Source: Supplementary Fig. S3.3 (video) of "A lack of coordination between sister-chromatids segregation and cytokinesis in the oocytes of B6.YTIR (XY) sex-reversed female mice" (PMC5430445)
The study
B6.Y(TIR) mice with X and Y chromosomes can develop ovaries, but these XY females are infertile. The authors compare oocytes from XY females with those from XX littermates, focusing on the second meiotic division.

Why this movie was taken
It belongs to a set of live confocal recordings of XX and XY oocytes. The file order and the text point to this one being an oocyte from an XY female. Immature (GV-stage) oocytes were injected with mRNAs for β5-tubulin-GFP (green, microtubules/spindle) and a red histone H2B fusion (chromosomes; called mCherry in the results, mRFP1 in the methods), then matured in vitro to metaphase II. They were activated without sperm using 10 mM SrCl2 in calcium-free medium and imaged at 37 °C for up to 5 h. Single panel; the grey layer appears to be transmitted light. In the related figure, XY images were compressed from Z-stacks. No clock or scale bar is visible; the frame interval is not given.

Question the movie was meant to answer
How do the spindle, the chromosomes and the cell as a whole behave after activation?

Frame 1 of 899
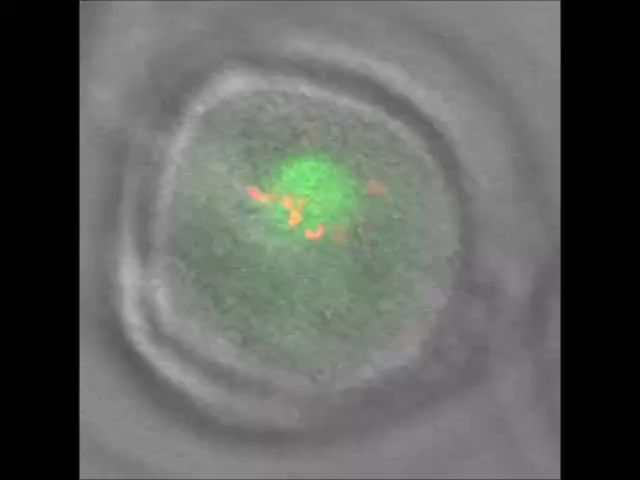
This is a mouse egg, probably from an XY female, inside its zona pellucida. A normal metaphase II egg holds its chromosomes level across a compact, barrel-shaped bipolar spindle lying beneath the cortex. Cytostatic factor, through Emi2, blocks the APC/C and so keeps cyclin B and securin intact. Strontium replaces the sperm by triggering calcium oscillations. In normal eggs these lead to Emi2 destruction and APC/C activation, sister chromatids separate, and the off-centre spindle directs a small second polar body outward. The experiment asks whether this egg's spindle and cortex can carry out that sequence.

The egg starts without a recognisable metaphase plate. β5-tubulin-GFP concentrates in a broad, rounded microtubule mass with no two clear poles, set well inside the cell outline rather than pressed against the cortex. H2B marks condensed chromosomes strung in irregular clumps along one flank of that mass, with fainter groups lying apart from it, so many seem poorly aligned or perhaps unattached. A spindle viewed end-on, or flattened from a Z-stack, could look rounder and more central than it is, but that would not easily explain such scattered chromosomes. The cell is still single and uncleaved, and the chromosomes' condensation suggests it remains in M phase, with no sign yet of anaphase.

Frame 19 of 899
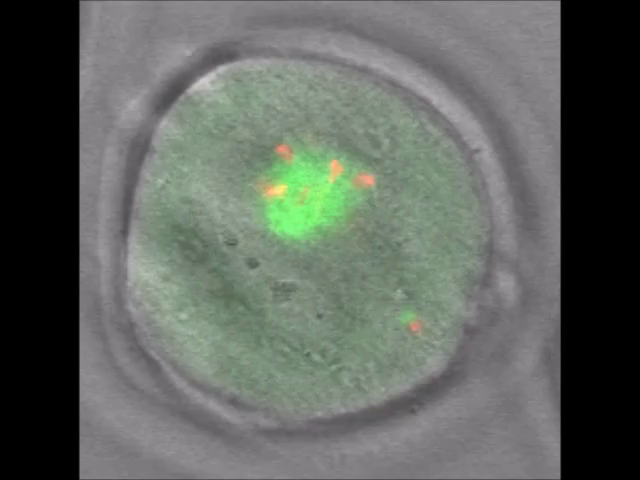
The egg has not visibly moved toward anaphase. Its outline widens and sharpens while chromosomes appear and fade nearly in place, so this interval probably steps through depth more than time, and the changes should not be read as chromosome movement.

Those successive levels show how disordered the division apparatus is. Separate condensed chromosomes surround and penetrate a rounded β5-tubulin mass, with no common plate and no two clear poles, which corrects my earlier impression that they lie mainly along one flank. Some look V-shaped or ring-like. A V would fit sister chromatids still joined at their centromeres, since mouse chromosomes are telocentric, but the resolution cannot prove it.

One H2B-marked clump lies far from the spindle, near the opposite cortex, with a small tubulin focus beside it. Chromatin can promote microtubule assembly through Ran-GTP, so this stray chromosome material may be organising its own microtubules. It could be left behind if the main spindle divides.

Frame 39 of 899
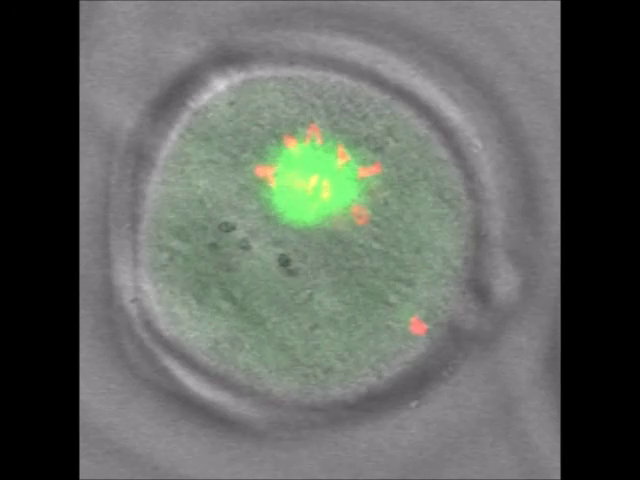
The egg remains arrested in an M-phase-like state. Its chromosomes are still condensed, with no two groups moving apart and no cleavage furrow. The imaged level jumps to another part of the cell and then steps inward again, so this is probably the start of a new stack. The spindle's growth and brightening along the way therefore come from depth, not from microtubule assembly.

Near the middle of the spindle, H2B-marked chromosomes form a rosette around the dense β5-tubulin mass, many projecting radially, with a few short rods inside. Probably microtubules hold them by their kinetochores while chromatid arms are pushed outward by polar ejection forces from chromokinesins. A bipolar spindle seen nearly end-on could also give a rosette, so my "no common plate" was too firm. Chromosomes occupying several depths still argue against a tight, flat plate.

The stray chromosome clump remains near the far cortex. It has not rejoined the main spindle, and its tubulin focus is barely evident at this level.

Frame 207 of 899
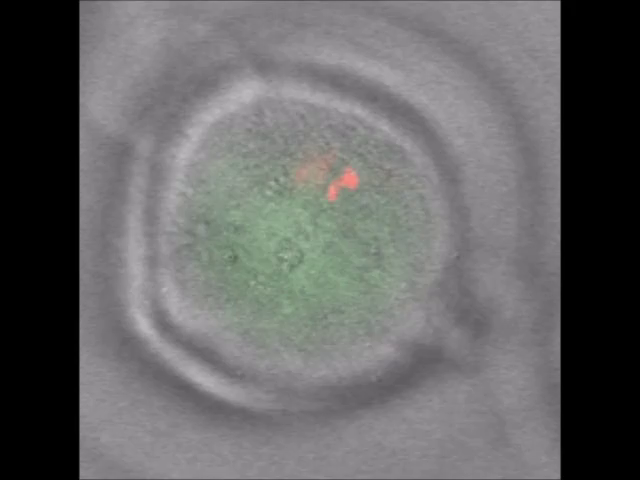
The egg's division apparatus is remodelled in two steps, and the egg is probably leaving its metaphase-like arrest without an orderly anaphase. First the chromosomes draw together while the β5-tubulin mass is still nearly as large and bright as before. Their spread shrinks from about 37% to 23% of the egg's width, and the rosette becomes a few thick, roughly parallel H2B-marked bars, so clustering precedes spindle loss. Then the tubulin mass fades to roughly half its area within one pass, and none is seen at the shallow level now reached. Cytoplasmic tubulin signal rises by about half, which favours depolymerisation over bleaching, although continued translation of the injected mRNA could add to it. A fall in cyclin B–CDK1 activity after strontium would be expected to do this, but neither marker reports it.

As the spindle fades, one lump parts from the bars. This could be irregular anaphase movement, but two matched sister sets are not evident. H2B remains compact, with no pronucleus.

The stray chromatin still lies at the far cortex and keeps its own tubulin, which runs between two lobes of it as the main spindle fades. This may be a miniature spindle. No furrow or new polar body is clear.

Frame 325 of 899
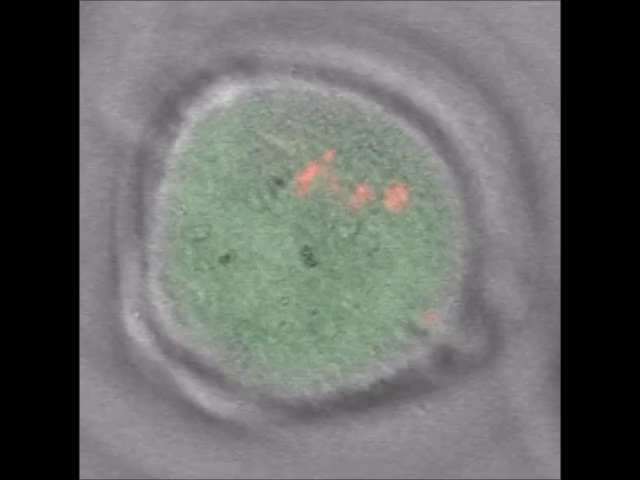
The egg has probably moved further out of M phase without completing a recognisable meiosis II division. The last trace of concentrated β5-tubulin disappears early in this interval, and the signal is now spread through the cytoplasm, so the spindle has largely or wholly disassembled.

The H2B-marked chromosomes first scatter and then settle. The two outermost groups draw apart from about 25% to 32% of the egg's width between the first two passes, when almost no spindle remains, and then nearly hold that distance. What moves them is unclear: residual microtubules below detection are one guess. The groups become compact and unequal: a branched clump, thick bars and a smooth, rounded body. Most chromatin stays between the two outer groups, so this does not look like separation into two matching sets, though some irregular chromatid separation remains possible. In other cells, chromosomes lose their mutual repulsion at mitotic exit and cluster (PMC8786303). The rounded mass could be starting a nucleus, but no enlarged, decondensed nucleus is visible.

The stray chromatin, still beneath the far cortex, keeps a little tubulin slightly longer than the main spindle does, then loses it. The small blebs outside it show no H2B signal and were already present, so they are not evidence of second polar body extrusion.

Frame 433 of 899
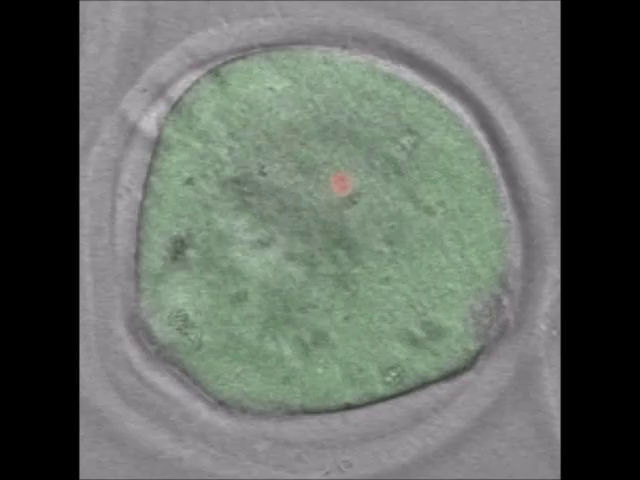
The egg is probably packaging its chromatin into several separate nuclei instead of one pronucleus and a polar body. Through a full depth pass, H2B marks at least three compact, smooth-edged round or oval bodies at different levels, one of them a nearly perfect sphere. This makes nuclear envelope assembly around separate chromatin groups more likely, although no envelope marker is present. The single body now in view is only the deepest, so the others have not been lost.

The process looks uneven: a branched clump near the shallow surface still has irregular, condensed arms, and one body is crescent-shaped. Distance alone does not explain why they stay apart, because the sphere and an oval body lie almost touching in projection and still do not merge. Perhaps each group is already sealed by its own surface. Their different sizes suggest unequal chromosome content, which H2B cannot count.

β5-tubulin remains diffuse at all levels, with no new spindle or midzone. The stray chromatin persists at the far cortex, and the cell remains undivided. A nearby granular, tubulin-poor patch shows no H2B, so it gives no evidence of a second polar body.

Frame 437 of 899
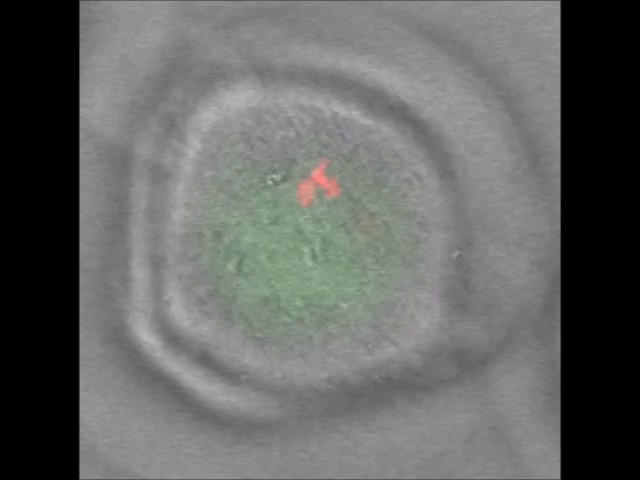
The egg has not visibly changed over this short interval. Its smaller outline and weaker β5-tubulin signal come from imaging back near its shallow surface, not from shrinkage or tubulin loss.

At this level the H2B-marked branched clump keeps its three thick, condensed arms, whereas the deeper body seen just before is compact and rounded. The egg's chromatin groups therefore still differ in shape within one cytoplasm that presumably shares the same fall in CDK1 activity. Probably the branched clump is several chromosomes stuck together along their arms, which a nuclear envelope would take longer to enclose and round up. It could also simply be a larger group that stays irregular.

No tubulin concentration surrounds the clump, so the chromatin does not appear to be rebuilding a spindle here. In normal eggs, chromatin close to the cortex can induce an actin-rich cap through Ran-GTP, but actin is unlabelled, and no protrusion or furrow is evident beside this clump.

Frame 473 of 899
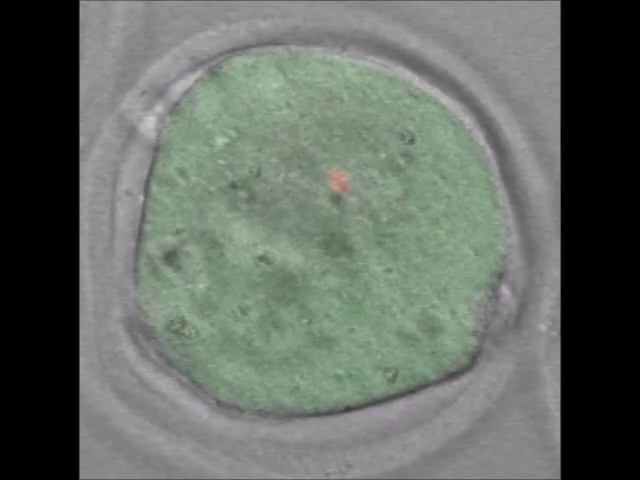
The egg appears to have changed little; this pass goes deeper through the cell and gives a fuller count of its scattered chromatin. H2B marks six groups in the interior: the branched clump, an oval body, a sphere, a rounded body with a short tail, a small irregular bar, and an elongated, less even mass at the deepest level, just below the bar. That is more than the three rounded bodies I counted before, and no two look like matched sister sets.

The compact rounded groups are probably becoming separate small nuclei, while the branched clump and bar lag. Even the sphere remains small and almost uniformly H2B-bright, without clear nucleolus-like gaps, so it has not swollen into a typical pronucleus. The stray chromatin near the cortex also stays small and irregular.

The oval body has drifted away from the sphere it nearly touched in the last pass, so the groups are not fixed in place. β5-tubulin remains diffuse, with no spindle or midzone that could regather these groups or direct a furrow. If each is enclosed separately, the egg would become multinucleate instead of expelling one chromatid set.

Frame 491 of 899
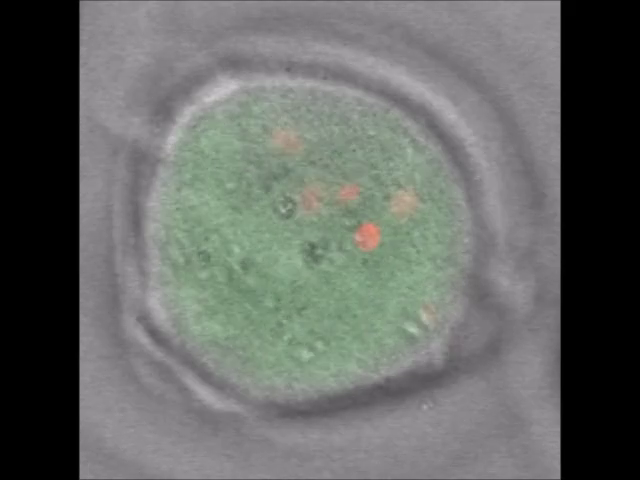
The egg has not visibly progressed toward division; a new pass inward from its shallow surface shows the same scattered, H2B-marked chromatin in an undivided cell with diffuse β5-tubulin. Within this pass the groups appear and fade in turn because they lie at different depths.

The body that looked oval in the last pass is now a compact, smooth sphere, clearly separate from the branched clump. It has probably rounded up, which fits a small nucleus forming around only some of the chromosomes. A slightly paler spot inside it is too faint to call a nucleolus precursor, and it has not swollen like a pronucleus.

The branched clump keeps short arms at its shallow end, and these lead downward into a thick, smooth-edged lobe and a smaller rounded one. Its chromosomes are probably stuck together and rounding up unevenly.

The stray chromatin stays near the cortex. The bright streaks beside it carry no extra tubulin signal, so they are refractile cytoplasm rather than microtubules, and no polar body is forming there.

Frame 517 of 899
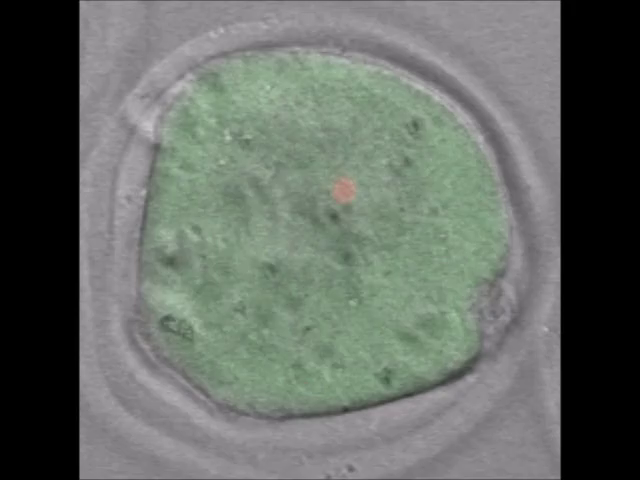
The egg has not visibly changed its state; this is the deeper half of the same pass, and it strengthens the case for several small nuclei forming independently. H2B marks a rounded body with a short tail, a small bar and a second, larger sphere at one level, then a single round body deepest of all. That deepest body looks elongated only where it meets the bar above, so the "less even" shape I gave it earlier was probably an effect of level.

The larger sphere is slightly paler and more mottled than the small, intensely H2B-bright bar. Its chromatin may be loosening first, perhaps because a nuclear envelope has closed around it and begun importing protein, but neither envelope nor import is labelled.

The stray chromatin remains a small, compact, two-lobed piece near the cortex. The notch in the nearby cell edge holds granular, tubulin-poor material without H2B, possibly first polar body remnants; it shows no chromatin being extruded and no spindle guiding a furrow.

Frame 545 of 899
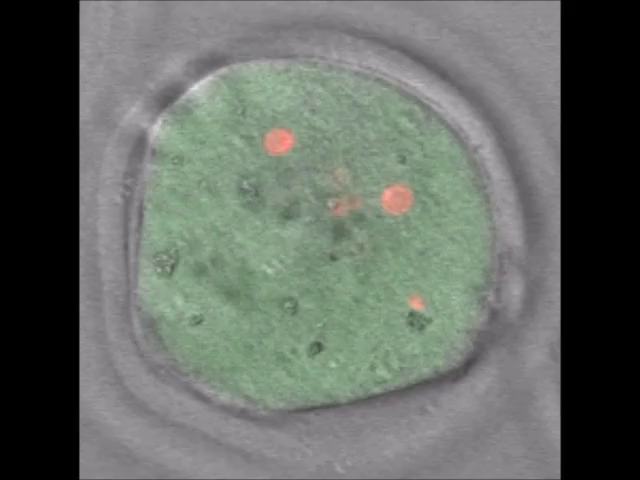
The egg is probably still assembling separate small nuclei, with little change between this inward pass and the last. The same H2B-marked groups reappear at their former levels in an undivided cell with diffuse β5-tubulin, so nothing is regathering them.

The nuclei-like bodies seem to be maturing at different rates. The larger sphere now has a brighter rim around a paler, mottled interior, which supports the idea that its chromatin is loosening. Chromatin lying against a new envelope or around a nucleolus precursor could give this pattern, though neither is labelled. The body that had a short tail now looks smoothly oval and may have finished rounding up, unless the tail lies at another level. The bar and branched clump remain dense and irregular. Even the largest sphere spans only about a tenth of the egg's width, small for a mature mouse pronucleus, as expected if each encloses only some of the chromosomes.

The stray chromatin stays compact inside the cell, with no furrow beside it.

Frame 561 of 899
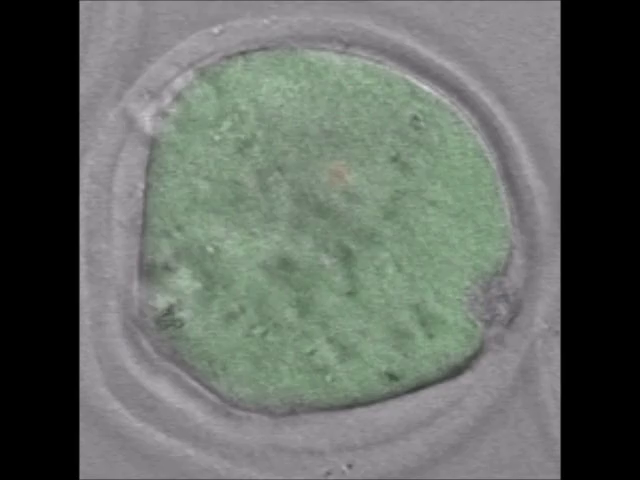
The egg has not visibly advanced; this deeper half of the pass shows its chromatin still divided among separate bodies, with no spindle to regather them. The two larger H2B-marked bodies leave focus first, then the deepest one sharpens alone as a compact, slightly oval body and fades in turn, at the same site as in the last pass. Its smooth edge fits a small nucleus enclosing only part of the chromosome set. It looks more evenly H2B-bright than the larger sphere did, so it has probably loosened less, although a cut near its edge could also hide a paler interior.

The stray chromatin drops out of focus before the granular notch in the nearby cell edge fully opens. The notch therefore lies mostly deeper than this chromatin and is not a furrow pinching it off. It contains no H2B signal and β5-tubulin shows no midzone beside it, which again favours old polar body remnants over a second polar body.

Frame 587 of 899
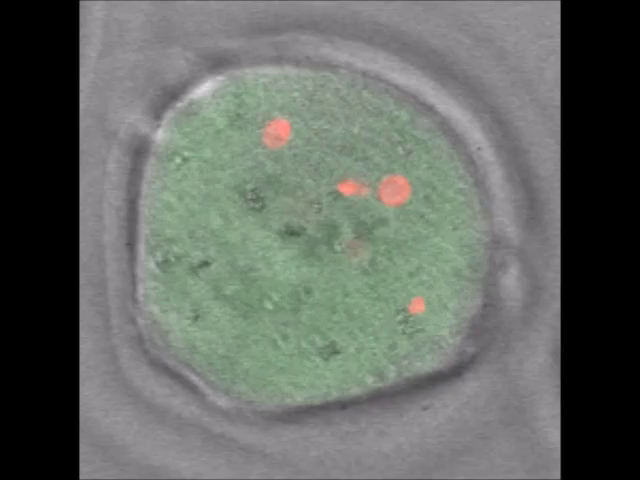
The egg is probably still maturing several separate small nuclei, and their chromatin remains out of step. In this new inward pass, the H2B-marked groups reappear in much their earlier arrangement. The larger sphere is again rim-bright with a paler interior, and the smaller sphere, now almost perfectly round, is a little mottled but no paler than in the last pass. The short bar and branched clump stay dense. The two spheres have therefore probably begun to loosen their chromatin first, the larger one more clearly. They share one cytoplasm with the lagging groups, so local differences, such as how soon an envelope closes and import begins, could explain the lag better than a cell-wide signal, though neither is labelled.

The branched clump now has stubbier projections and narrows to a smooth, pointed lobe deeper down, so it may be slowly rounding up, unless its arms fall between levels. The larger sphere still spans about a tenth of the egg, with no clear swelling.

β5-tubulin stays diffuse, the stray chromatin remains compact inside the cell, and no furrow has formed.

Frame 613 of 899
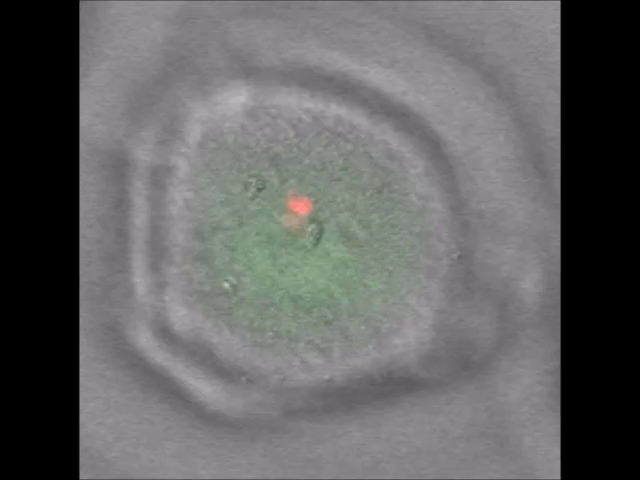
The egg is probably continuing to mature its separate small nuclei, with loosening chromatin now perhaps extending to the deepest one. At its sharpest level, that H2B-marked body is smooth and slightly oval, with a paler interior and a brighter edge on one side. In the last pass it looked more evenly bright, so it may be following the two spheres, though a slightly different cut could give the same pattern.

The view then returns to the shallow surface, where the branched clump no longer shows three long arms. H2B marks one compact, bright piece beside a dimmer rounded lobe. This strengthens the case that its stuck chromosomes are slowly rounding up, with deeper levels needed to rule out hidden arms. Its upper part remains dense, so it still lags behind the spheres.

The stray chromatin stays inside the cell, and the granular notch deeper down shows no clear H2B. With β5-tubulin still diffuse and no furrow cutting inward, nothing is expelling a chromatid set.

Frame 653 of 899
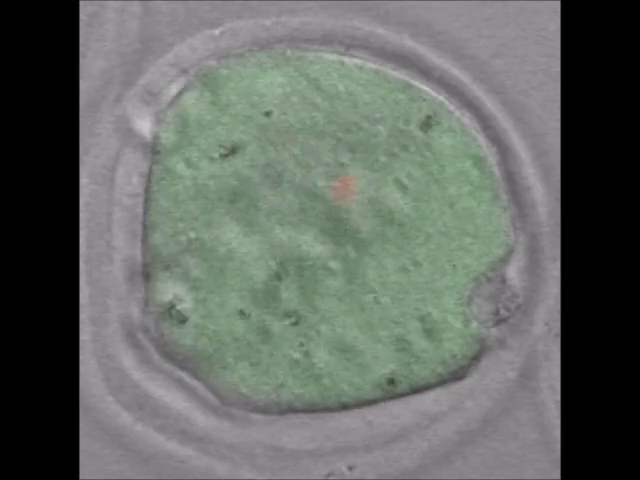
The egg is probably still converting its scattered chromatin into separate small nuclei, and the branched clump has begun to catch up. This full inward pass finds no long arms at deeper levels. The clump is now teardrop-shaped, with a dense, pointed upper part joined to a rounded lobe whose paler interior and brighter rim resemble the spheres. One end has therefore probably loosened while stuck chromosomes at the other stay condensed.

The formerly tailed body is now round and brighter along one edge than inside, and the deepest body again looks mottled, so both have probably begun loosening. I again count six interior H2B-marked groups.

The short bar and the stray piece near the cortex remain the densest as well as the smallest. In other cells, lagging chromosomes can acquire envelopes that lack nuclear pores and import poorly (PMC8080619), so the same weakness could delay them here, though this is a guess. With β5-tubulin diffuse, no furrow, and no H2B in the granular notch, the egg remains undivided.

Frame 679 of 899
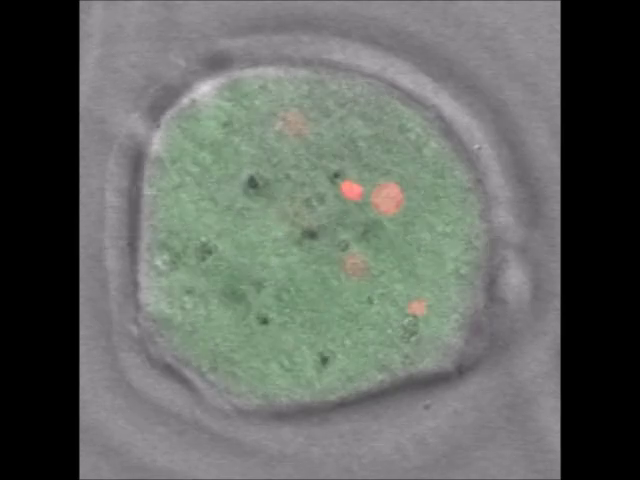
The egg is probably still packaging its chromosomes into several small nuclei, and the former branched clump is now close to becoming one. In this pass inward from the shallow surface, the clump tapers less than before and deepens into a smooth oval with a bright H2B rim and paler interior. Its stuck chromosomes have probably rounded up together, although the shallow end remains dense.

The short bar still lags. It lies beside the larger sphere at the same level, yet is much more intensely H2B-bright, so depth or bleaching alone would not easily explain the contrast. The sphere's chromatin is probably more dispersed, while the bar remains compact, now as a stubby oval. Even so, the sphere still spans only about a tenth of the egg, without pronucleus-like swelling.

The stray piece remains small and dense inside the cortex. β5-tubulin stays diffuse and no furrow appears; the deepest body has not yet been reached in this pass.

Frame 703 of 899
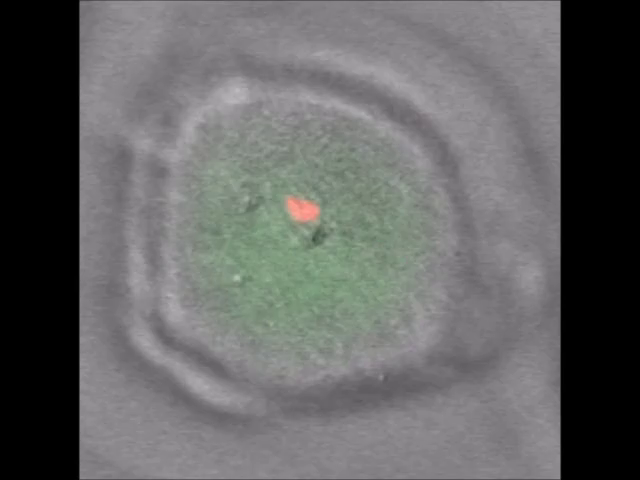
The egg is probably still maturing several separate small nuclei, with little change beyond the deepest chromatin becoming rounder. As this pass ends, that H2B-marked body is nearly circular and mottled where it was slightly oval before, and it matches the spheres more closely. This supports its loosening, though the cut could differ slightly. The formerly tailed body stays smooth, but is slightly oval in this pass rather than round, so its outline is not yet steady or is cut at an angle.

Back at the shallow surface, the top of the former branched clump is still dense, angular and slightly cleft. Calling it close to one nucleus was therefore too generous: its deeper part has rounded, but some stuck chromosomes here still look condensed. Being near the surface could boost its brightness but would not easily explain its angular shape.

β5-tubulin remains diffuse, and the stray chromatin left focus inside an undivided cell. The granular notch again shows no H2B, so no chromatid set has been expelled.

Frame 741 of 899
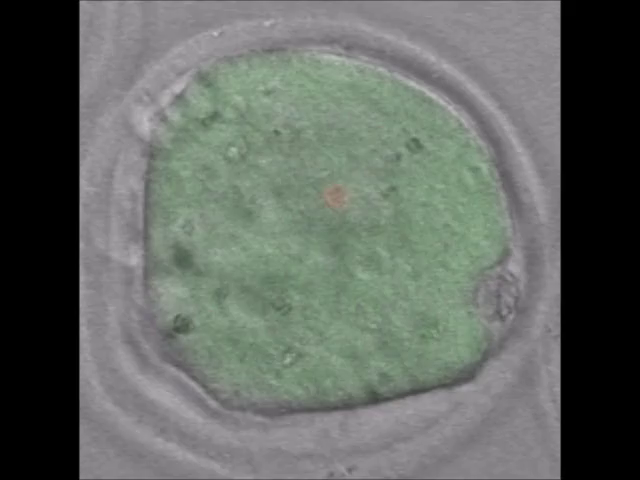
The egg is probably still maturing its separate small nuclei, and the formerly tailed body now shows its loosening more clearly. At its sharpest level this H2B-marked body is nearly round, with a paler, mottled interior and a bright crescent along one edge, stronger than the bright edge already present in the last two passes. The deepest body is also round and mottled. Chromatin drawn toward a new envelope, or around nucleolus precursors, could give this pattern, though neither is labelled.

The former branched clump is still dense at the shallow surface, but its angular, cleft top gives way just below to one blunt oval without arms, so its chromosomes are probably rounding up as a single unit. The short bar remains much more intensely H2B-bright than the sphere beside it at the same level, and the stray piece also stays small and dense.

The two spheres lie somewhat closer together than in the last pass, after earlier drifting apart, but no groups have merged or swollen like a pronucleus. β5-tubulin is diffuse and the notch lacks H2B, so the egg remains undivided, with its chromatin scattered.

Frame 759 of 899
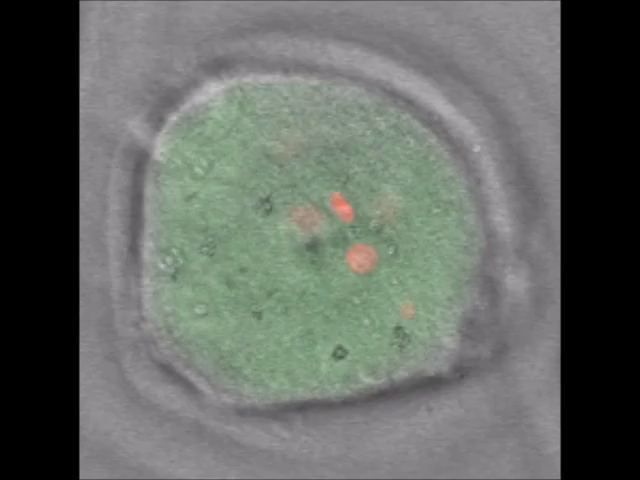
The egg is probably still maturing its separate small nuclei, with the former branched clump a little further on. In this new pass inward, its H2B-marked top is still dense and tapers to a point, while the level below shows a broad, slightly oval outline, no rounder than in the last pass but with a clearer bright rim and paler interior. Most of its stuck chromosomes have therefore probably loosened as one unit, perhaps inside a single envelope, with a condensed remnant at the shallow end.

The short bar remains intensely H2B-bright beside a paler, mottled sphere. It is an elongated rod here, so the "stubby oval" I described earlier was not steady rounding and may have been a different cut. Its continued lag fits poor envelope assembly or import, though this is still a guess.

The stray piece is small and is no longer against the cortex: over several passes it has drifted inward, and it now lies more than a tenth of the egg's width from the edge. β5-tubulin stays diffuse and no furrow cuts inward, so the egg remains undivided.

